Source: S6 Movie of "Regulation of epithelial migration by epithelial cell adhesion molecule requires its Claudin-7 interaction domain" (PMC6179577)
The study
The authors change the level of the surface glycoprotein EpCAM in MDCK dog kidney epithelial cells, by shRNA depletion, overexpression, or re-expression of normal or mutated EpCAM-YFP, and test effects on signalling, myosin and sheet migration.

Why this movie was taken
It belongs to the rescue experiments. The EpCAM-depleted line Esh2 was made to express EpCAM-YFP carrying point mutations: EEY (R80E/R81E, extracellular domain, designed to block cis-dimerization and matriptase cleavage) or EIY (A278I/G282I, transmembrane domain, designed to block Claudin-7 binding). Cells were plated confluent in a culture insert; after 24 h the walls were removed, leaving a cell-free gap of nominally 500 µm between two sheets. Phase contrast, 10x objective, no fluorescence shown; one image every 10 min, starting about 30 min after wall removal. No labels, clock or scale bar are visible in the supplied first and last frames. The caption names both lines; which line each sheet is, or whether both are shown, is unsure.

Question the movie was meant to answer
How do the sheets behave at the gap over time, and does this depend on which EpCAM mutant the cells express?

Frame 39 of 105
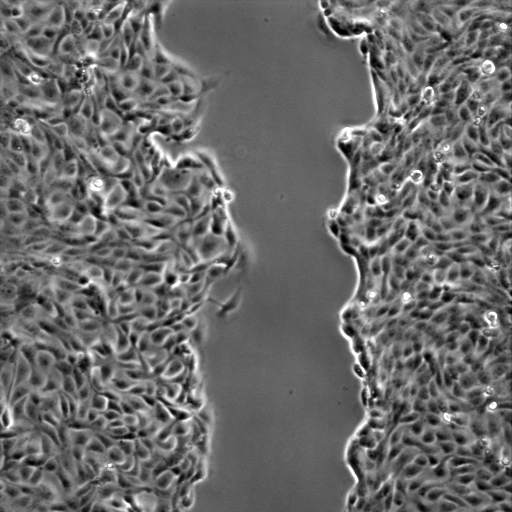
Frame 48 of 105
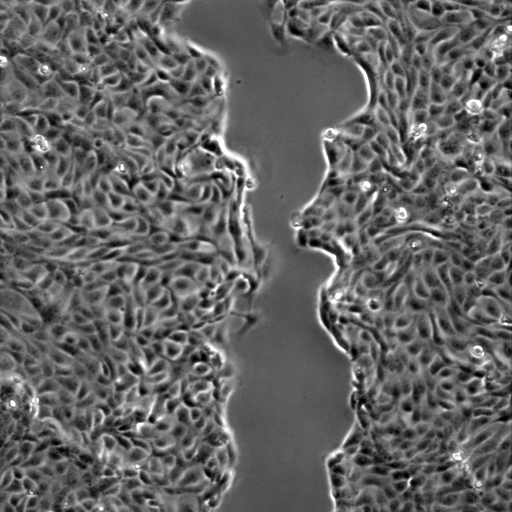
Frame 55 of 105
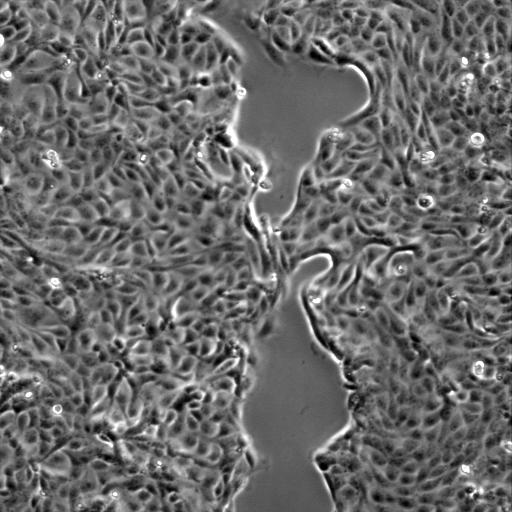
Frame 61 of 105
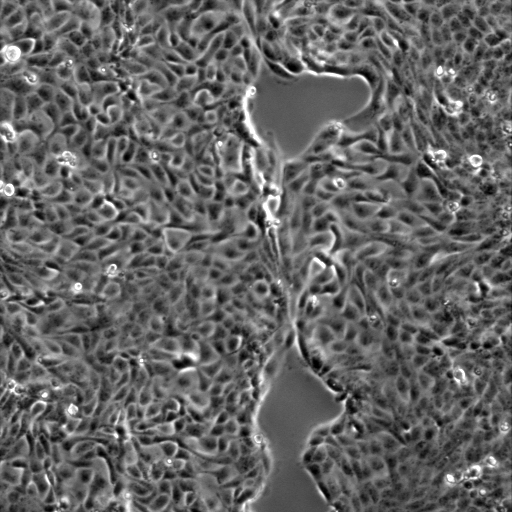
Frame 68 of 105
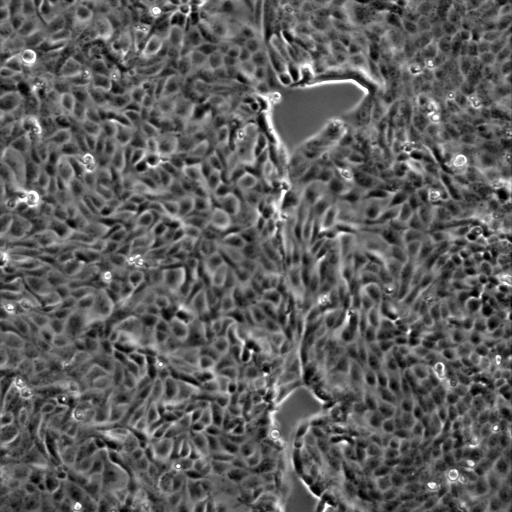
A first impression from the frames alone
Concave edge stays pinned for about 5 h, then releases as the lower opening seals. Seen: the curved apex of the upper bay stays within about 5-10 µm from roughly frame 39 to frame 68, longer than the 7.8-10.7 h given in the summary. Between about frames 69 and 72 it lets go and retreats steadily, roughly 40-50 µm by frame 78 if the first gap is 500 µm. The lower opening seals at frames 72-73, over 400 µm away along the seam. The tip of the hooked inlet also stays in place from frame 51 to about frame 60 while its mouth is bridged and filled. Known from other work: concave edges usually advance quickly under a tensile actomyosin cable. Inference: local flow away from the gap lasted only about 2 h, so it cannot explain the whole stall. A static rim (strong adhesion, missing protrusions, or a cable anchored at its ends) fits better, and release may need a change in tissue-scale stress. The match in time with the lower closure may be chance.

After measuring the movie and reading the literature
Stalled bay edge moves when its sheet surges
A hollow in one advancing cell sheet stood still for hours while nearby cells parted around it, and moved again when the whole sheet surged toward the gap, about an hour before the distant opening closed; the parting of cells was seen in this bay but is not a general feature of stalled bays.

Two claims failed their tests and come first. Release of the bay does not coincide with the lower seal, and the parting of cells behind this bay is not a general cause of stalled bays: it exceeded same-sheet controls in only 15 of 30 stalls in the other movies.

Two sheets close a gap; by Fig 8B the left is most likely the fast EIY line and the right the slower EEY line. The first reader saw a bay in the right sheet pinned for about five hours, then released as the lower opening sealed.

The stall is real. The apex stays within 3 px (about 5 µm) from frame 45 to 65 and within 14 µm for about 6 h; kymographs agree. Drift over frames 39-68 is about 21 µm, larger than claimed. Release is at frame 65.5, while the upper pocket of the lower opening is last detected at frame 71, about an hour later.

For this bay, tissue flow accounts for much of what is seen. As protrusions grow above and below, near-rim cells part upward and downward; tangential divergence is 0.034-0.047 per frame over frames 40-57 and turns convergent (-0.022) at 64-69. The right sheet's gapward motion falls from -1.9 px/frame to about zero at 46-55 and surges from frame 63; the apex follows with a best lag of 3-5 frames, r 0.93. This is one smooth episode, so the correlation cannot prove cause.

In the other movies, the rest of the sheet sped up toward the gap at 19 of 27 stall ends, 15 of them in the top fifth of times. That supports a sheet-wide trigger, but stalls in one sheet are not independent, stage drift could imitate it, and in the main movie only 1 of 6 stall ends reaches the top fifth.

Some evidence favours a resisting rim: at frames 34-42 and 58-63, tissue behind moves gapward while the rim barely does. Closure of the bay into a hole around 58-61 is another possible trigger. Phase contrast cannot show actin, myosin or adhesion, so the mechanism is untested.

Stalled bays are ordinary: all five other movies have them, and concavity alone does not predict slowness. The paper plots only area at 6 h and leader cells in other lines. The nearest paper, PMC4510701, finds concave edges fast; what remains new is one timed exception. Testing it needs repeat fields with drift markers, myosin imaging and rim cuts.

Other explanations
1. Static rim (strong adhesion, missing protrusions, cable anchored at its ends), about 0.3 as main cause. For: rim still while tissue behind has vx -1 to -3; smooth bright rim; splitting is not general. Against: at 40-57 cells leave sideways and release follows the sheet surge. Untestable here: no actin, myosin or paxillin.
2. Release triggered by the lower seal, about 0.03. Against: release 6-7 frames earlier. A graded effect of the shrinking pocket is not excluded.
3. Bay becoming a closed hole, then purse-string speed-up, about 0.15. For: it separates from the lower opening by frame 51 and its top seals about 58-61, shortly before release. Against: flow changes over the whole right sheet.
4. Simple rearward flow for the whole stall. Against: tissue directly behind the apex never moves away on median; rightward flow lies lower in the sheet, about frames 49-62.
5. Drift, focus or splice artefact, about 0.02 for the stall. Against: left sheet moves steadily at +3 px/frame while this rim is still; no jump in frame differences.

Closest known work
Nearest: PMC4510701 (opened), Gap geometry dictates epithelial closure efficiency: concave edges carry a continuous actomyosin cable and move faster; protruding regions halt until neighbours catch up. Same: MDCK edges with local curvature and halts. Differs: here a concave bay halts for hours beside a drifting sheet. What is left as new: one described case in which that halt ends just after a sheet-wide flow change.
PMC6110746 (opened): followers feed fingers and a leader holds a territory set by force correlation. Same: tissue drawn to protrusions. Differs: no bay stall or release.
PMC9276766 (opened): one MDCK tissue displaces another after collision, driven by density gradients. Same kind as the rightward flow at 51-60. Differs: no enclosed bay.
Not opened, abstracts only: PMC7498264 tissue-spanning vortex; PMC7075903 swirls from persistent motility; PMC12527913 and PMC10482382 curvature-dependent crawling versus cable.

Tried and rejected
Seal-triggered release: rejected on order of events. Flow splitting as a general cause of stalled bays: rejected, 15 of 30 above controls; tangential flow falling after the stall in 16 of 28, also chance. Concave edges generally slower: rejected, r from -0.19 to 0.27 in 12 fronts. Special to this mutant line: rejected; concave stalls of 12-54 frames occur in all five other movies, and fronts of any shape in slow sheets stall 40-60 frames. Stage drift as cause of the stall: rejected. Apex values after frame 76 discarded because segmentation jumped to other tissue; some rim-peak outliers ignored. Three late S1 stalls could not be tested for flow after release.

